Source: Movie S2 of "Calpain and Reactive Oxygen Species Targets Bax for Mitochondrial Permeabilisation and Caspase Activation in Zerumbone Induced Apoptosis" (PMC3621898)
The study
The authors treat cultured human cancer cells with zerumbone, a compound from the ginger Zingiber zerumbet, and use live-cell fluorescent probes to follow cell signalling and cell fate over time.

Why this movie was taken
It follows a caspase sensor in living Ovcar-8 cancer cells given 50 µM zerumbone; the text says filming began after 24 h of drug. The cells express ECFP-DEVD-EYFP, two fluorescent proteins joined by a linker that active caspase-3 and -7 can cut. Colour shows the ECFP/EYFP ratio on the scale at top left (0 violet, then blue, cyan, green, yellow, to red for high). A low ratio means intact sensor; a higher ratio means cut sensor. The cells were also stained with TMRM (mitochondrial membrane potential), shown in companion Movie S1, not here. Single panel, widefield. The printed clock runs from 0:00:08 to 9:25:08 of acquisition; the stated interval is 5 min, but 35 frames over this span average about 17 min. Scale bar 50 µm.

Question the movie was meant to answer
Does the sensor ratio change in treated cells during filming, and if so in which cells, when, and how do those cells look?

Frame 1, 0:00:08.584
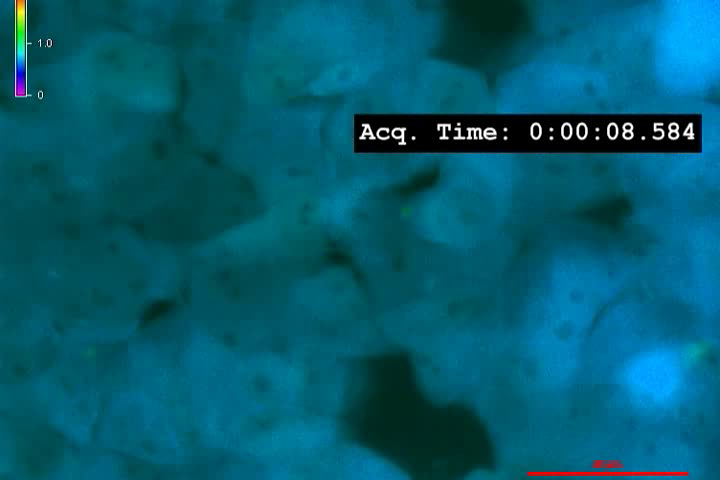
These Ovcar-8 ovarian cancer cells make a protein that reports on their executioner caspases. While the DEVD linker is whole, excited ECFP passes energy to EYFP, keeping the ECFP/EYFP ratio low. Caspase-3 and -7 normally sit in the cytosol as inactive zymogens. In other apoptotic systems, death receptors or cytochrome c released from mitochondria activate initiator caspases, which cleave these zymogens; the active enzymes then cut substrates at DEVD-like sites, and here they would also separate the two fluorophores and raise the ratio. The experiment asks whether zerumbone pushes cells over that threshold, and whether they do so together or one by one.

After about 24 h of drug, nearly all cells still hold intact sensor: the ratio is uniformly low, below 1. Most remain broad, flat and in contact with neighbours, with only a few cell-free gaps, so they are still attached and spread. Two compact, brighter bodies toward the right are probably rounded or thicker cells; their ratio is also low, so rounding alone does not indicate caspase activity. A few tiny higher-ratio specks are too small to be whole cells and may be debris from earlier deaths. Most cells have therefore not detectably activated executioner caspases, although upstream stress could already be under way.

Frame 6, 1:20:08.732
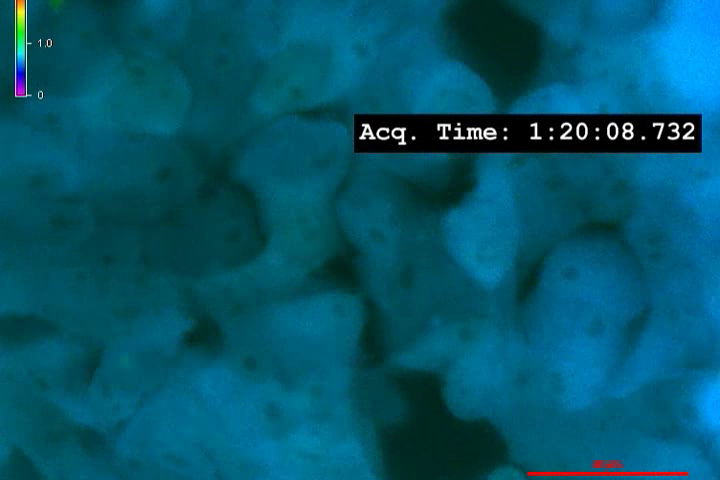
The monolayer is loosening at its cell-cell borders while the executioner caspases stay below detection. Over 80 minutes, neighbours gradually draw apart: clefts open around the large oval cell on the right, and a narrow, tailed cell in the centre, overlapping a broader cell above it, becomes exposed as gaps widen on both sides. Sharper focus after the first frame exaggerates some borders, but the clefts keep growing afterwards. The compact bright cell slides outward past its neighbours by roughly 20 µm in the first 50 minutes, well beyond the few micrometres that the whole field shifts, so it is probably only loosely attached.

Every whole cell keeps a low ratio, about 0.75, so its sensor is still largely intact. In other apoptotic cells, caspase cleavage of ROCK1 drives forceful contraction and blebbing (PMC8087448); low caspase activity and the absence of obvious blebs make that an unlikely cause here. More probably, actomyosin tension is pulling against weakened adhesions, either as an early drug stress response or through ordinary cell motility, which this movie cannot separate without an untreated control.

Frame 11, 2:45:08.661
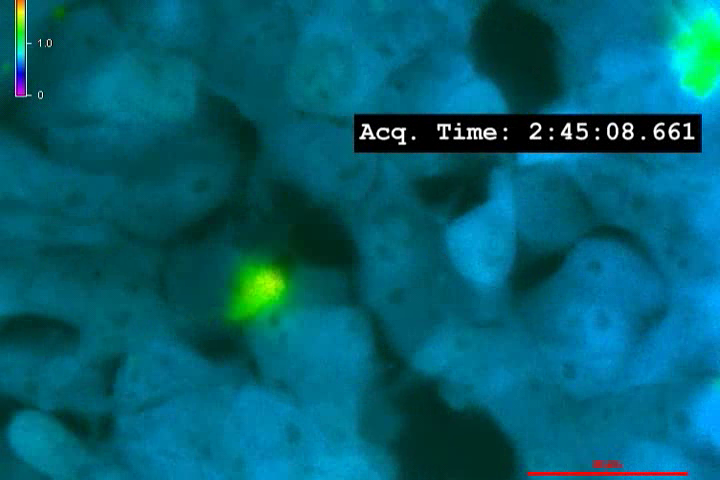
Executioner caspases have now switched on in two individual cells while their neighbours keep intact sensor. The clearest is the narrow central cell. Its ratio is still low, below 0.8, at 2:10, but by 2:30 it is near 1 in the nucleus and trailing process and almost 1.2 in part of the cytoplasm, so caspase-3/-7 cut much of the sensor within 20 minutes. The lower nuclear value could mean that cleavage lags there, or that uncut sensor in an overlapping cell dilutes it. The cell is still stretched and attached then; by 2:45 it has pulled into a compact body with a higher ratio, leaving bare space. Cleavage therefore precedes collapse here, which fits caspase-driven contraction, perhaps through ROCK1, and loss of adhesion. The broader cell that overlapped it keeps a low ratio.

The second cell, at the upper right, is already compact with a high ratio at 2:10, so its order of events is hidden; its outline later becomes ragged, perhaps from blebs or retraction fibres. In other cells, mitochondrial permeabilization triggers similarly abrupt activation after a variable delay, which would explain the asynchrony.

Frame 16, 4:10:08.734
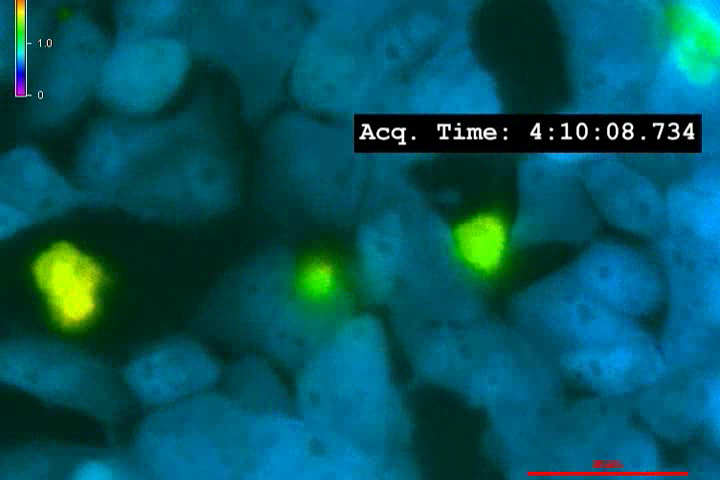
Executioner caspases fire in two more cells, again one at a time. The broad, flat cell at the left edge still holds mostly intact sensor at 3:35, with a ratio just below 0.8; by 3:50 its ratio is about 1.3 throughout the cell, while it remains angular and partly spread. By 4:10 it has contracted into a lumpy mass with a still higher ratio, about 1.5, so cleavage probably continued during collapse. This repeats the earlier order, though the cell's border was already withdrawing while its ratio was low, so some retraction precedes detectable cleavage. The tapered cell right of centre switches and rounds between 3:50 and 4:10, too fast to order.

The first responder keeps shrinking and its ratio appears to fall. Re-ligation of the sensor is implausible; leakage, fragmentation or overlap with the low-ratio cell beneath is likelier. Cells bordering the dying ones also retract and become more compact, yet keep low ratios, so a neighbour's death does not promptly trigger theirs. The variable delay probably reflects differences in drug stress or apoptotic threshold.

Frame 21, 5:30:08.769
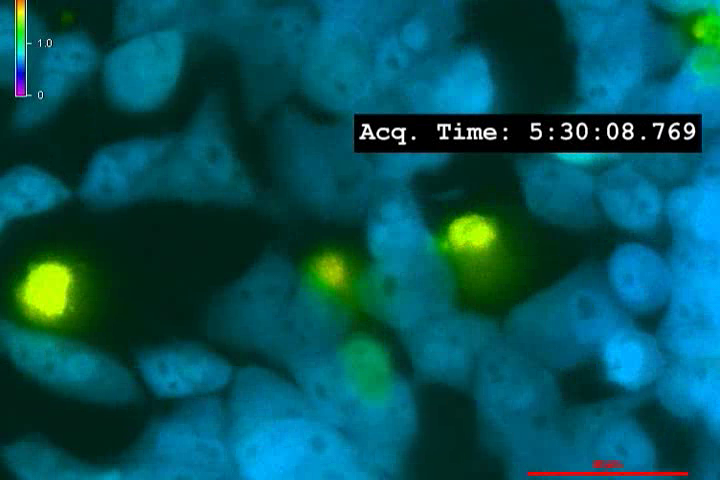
The cells whose caspases fired earlier are now in apoptotic demolition. The responder right of centre divides into two lobes by 4:25 and two distinct rounded bodies by 4:40; by 5:00 one stays compact while the other is a diffuse glow, probably lifted out of focus. The left-hand responder pushes out a lobe, then becomes one compact body by 5:00, so that lobe was pulled back, tucked beneath or lost from focus. In other apoptotic cells, ROCK1-driven actomyosin contraction shapes such blebs and fragments. Their ratios stay high, so the sensor remains cut.

The first responder also splits, and its core ratio climbs again; the fall I noted was therefore probably signal mixing with the cell beneath, not a real reversal.

Between 5:15 and 5:30 a blurred oval of intermediate ratio appears over a low-ratio cell below it. This may be a newly switching cell or a drifting apoptotic body. Elsewhere, survivors keep retracting and some round up, still without detectable cleavage.

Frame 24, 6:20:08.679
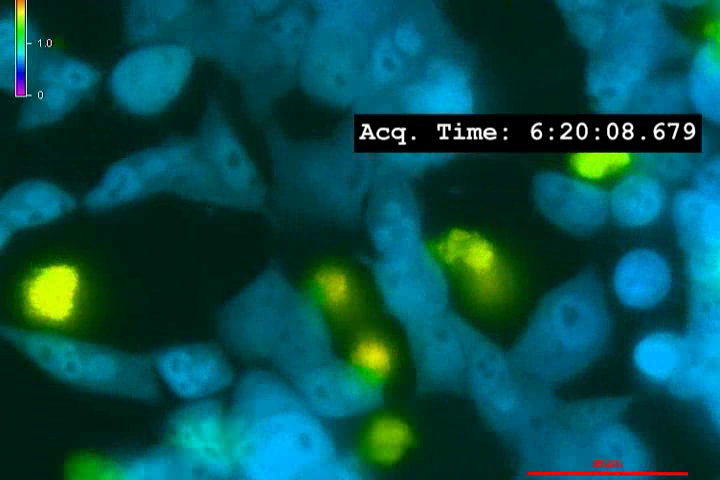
Executioner caspases are now firing in more cells and at a faster pace, though still not in unison. The blurred oval near the first responder was probably a newly switching cell: by 5:50 it has shrunk to a compact, high-ratio body, whereas a drifting apoptotic body should already have been high. Just below it, another cell is diffuse and intermediate at 6:05, then compact and high by 6:20. Another upper-right cell, mostly hidden by the clock, climbs stepwise from 5:30 to 6:05, so its sensor is cut over tens of minutes. At the lower left, one cell reaches about 1.2. The broad cell near it looks patchy and only slightly raised; this could be early cleavage, but the uneven pattern fits light from a switching cell above or below it at least as well.

Some new responders adjoin dying cells, but shared drug exposure or chance could explain that as well as a local signal.

Two right-hand cells become smooth spheres and separate from neighbours with their sensor still intact. They have lost adhesion or entered mitotic rounding without detectable executioner activity; this probe cannot tell which. The upper one still shows a dark spot, probably a nucleolus, when already round at 6:05, which argues against it being far into mitosis then.

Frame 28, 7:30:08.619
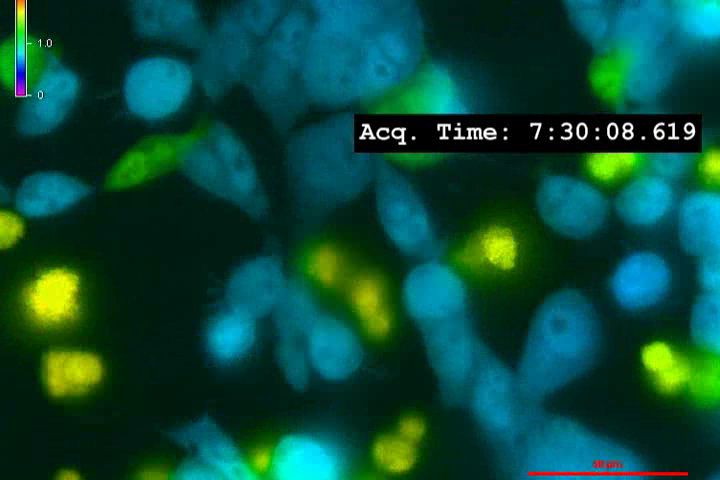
Executioner caspases are recruiting cells faster, and the order of cleavage and rounding now clearly differs between cells. The spindle cell at the lower left still has intact sensor at 6:40. By 6:55 its ratio is about 1.1 along its whole length while it stays stretched; by 7:10 it is contracting at about 1.5, and by 7:30 it is a lumpy, compact body. By contrast, the lower of the two right-hand spheres rounded first: its ratio rises at 6:40, climbs by 6:55, and the body is lobed by 7:30. That makes successful mitosis unlikely for this cell, though death from mitotic arrest remains possible; the other sphere stays low.

The patchy cell near the lower edge peaks at about 0.9 at 6:40 but is back below 0.8 by 6:55, as a separate high-ratio body appears beside it. Since cleavage is irreversible, its raised signal was probably light from that body, and its own sensor is still largely intact.

Several more cells rise between 7:10 and 7:30, including an elongated, still-attached cell whose touching neighbour remains low. Near the first responder, a broad low-ratio area resolves into separate retracting cells, probably overlapping before, so detachment continues without detectable cleavage. Prolonged drug stress is probably bringing more cells to their individual thresholds.

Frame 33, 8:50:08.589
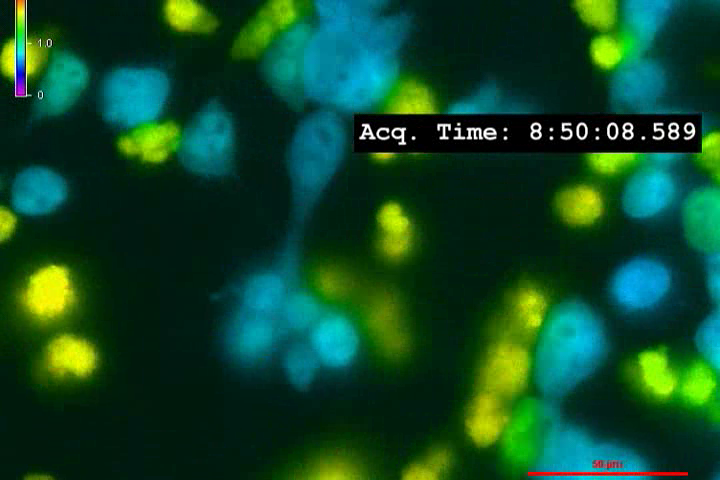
Executioner caspases are now clearing many of the remaining attached cells, and activation within a cell stays fast. The spindle cell near the centre has intact sensor at 7:30, a ratio near 1.2 while still stretched at 7:45, and is compact with a higher ratio by 8:00. Near the top, another elongated cell starts to rise by 8:35 and is well above 1 by 8:50, before it has fully rounded.

In the chain of touching cells below the central spindle, the middle cell has switched and contracted by 8:20, the rounded cell above switches by 8:35 and the cell below by 8:50. That succession could reflect a local signal or lost anchorage, but adjoining cells still keep low ratios, so contact with a dying cell is not enough. The rounded cell trailed thin retraction fibres while its sensor was whole, so it withdrew before detectable cleavage.

A mixed-ratio cluster at the lower edge leaves focus by 8:00, probably by detaching, so visible survivors may not represent every cell's fate. Intermediate ratios in further cells suggest cleavage is continuing, while the remaining right-hand sphere still has intact sensor: rounding does not bring prompt activation.

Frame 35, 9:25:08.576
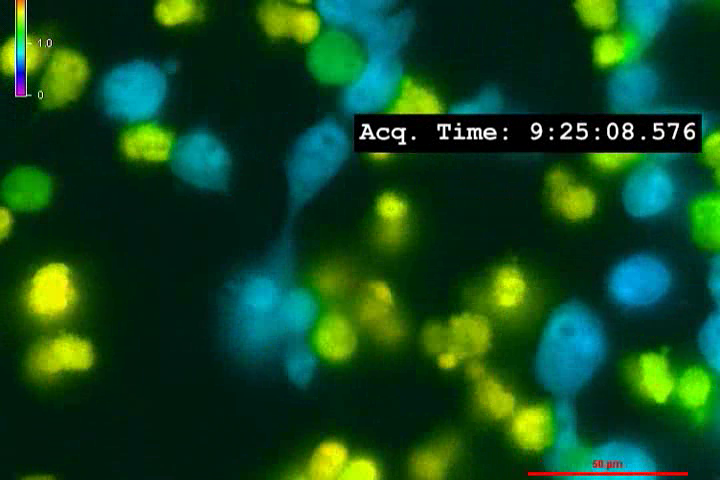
Executioner caspases keep switching on cell by cell to the end of filming, and most new responders here had rounded before their sensor was cut. The sphere at the edge of the central cluster is low at 8:50, intermediate at 9:10 and high by 9:25, while the cells touching it stay low. A rounded cell at the left edge follows, from below 0.8 at 8:50 to about 1.3 by 9:25; it stays smooth, so it is probably caught mid-cleavage. An exception is a cell near the upper left, which rises past 1.3 by 9:10 while still tapered. Near the top, the broad low-ratio mass resolves into a sphere of about 1.1 and a low-ratio cell, again suggesting overlap.

Older responders right of centre break into separate lobed bodies, and the last cell of that chain is now compact. They retain a high ratio, as expected of irreversible cleavage.

The large oval cell beside them, the tethered teardrop cell and the right-hand sphere still hold intact sensor. Thresholds or drug stress probably differ between cells; without an untreated control, this movie alone cannot attribute the deaths to zerumbone.

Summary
These Ovcar-8 cells carry a sensor whose ECFP and EYFP separate when caspase-3/-7 cut its DEVD linker, raising the ECFP/EYFP ratio. At 0:00, after about 24 h of zerumbone, nearly all cells are spread and touching, with intact sensor (ratio about 0.75). Over the next 80 minutes neighbours draw apart without detectable cleavage. The first clear activations appear by 2:10–2:30, two more follow by 3:50–4:10, and recruitment quickens after about 5:30. In well-resolved cells, the ratio rises to about 1.4–1.5 within one or two frames (about 15–35 minutes), though some climb more slowly. Responders become compact, and several then form lobes or split into bodies that keep a high ratio, as expected of irreversible cleavage. Companion Movie S1 shows TMRM in the same field on the same clock. The central cell, the tapered cell and the rounded cell of the chain lose structured mitochondrial TMRM in the same frame interval as their ratio jumps, whereas the left-edge cell loses more than half of its TMRM by 3:35, before its ratio rises. This fits a mitochondrial route, but TMRM reports potential, not cytochrome c release. By 9:25 many visible cells have switched, the sheet has broken up, and a minority still hold intact sensor.

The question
Yes. The sensor ratio rises in many cells, individually rather than together. The share of the cell-covered area with a ratio above 1.1 goes from none at 0:00 to about 1% at 2:45, 7% at 5:30, 23% at 7:30, 45% at 8:50 and 57% at 9:25. This area share is not a cell count, because dying cells shrink and glow beyond their borders. Some cells switch while still stretched and attached (central cell 2:30, lower-left spindle 6:55) and then collapse; others round first (lower right-hand sphere, 6:40). Most high-ratio cells end compact or lobed, while low-ratio survivors range from attached to spherical.

The movie answers whether, when and how clearly, but "which" only partly: cells overlap, so a neighbour's light can raise a cell's apparent ratio for a while, and some detach or leave focus. It cannot attribute cleavage to zerumbone without an untreated control, nor exclude pH effects on EYFP without a caspase inhibitor or uncleavable sensor.

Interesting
Cells retract before detectable cleavage. Gaps open by 1:20 and widen around low-ratio cells; in the left-edge cell, Movie S1 shows TMRM declining over the same period. Adhesion, cytoskeletal or mitochondrial stress may precede executioner activity. The order is clear, the cause uncertain. Test with untreated and pan-caspase-inhibited cells, imaging TMRM, focal adhesions, cadherin and actomyosin.

One right-hand cell stays rounded from about 6:20 to 9:25 with intact sensor, whereas the sphere below it switches at about 6:40. In Movie S1 the survivor keeps bright TMRM to the end, as do the large oval and the teardrop cell, while the sphere that switched was already dim by 3:35, about three hours earlier. Polarized mitochondria make caspase-independent injury less likely for the survivor; a high apoptotic threshold, simple detachment or mitotic arrest remain. Persistence is clear, the explanation a guess. Test whether TMRM predicts switching across many cells, and add a histone reporter and washout.

Adjoining cells in the central chain switch in succession between about 8:00 and 8:50, yet other neighbours of dying cells stay low. Lost anchorage, a local signal or chance could be responsible; my confidence in spread is low. Test by comparing neighbour timing with randomized positions across many fields, and by killing single cells with a laser.

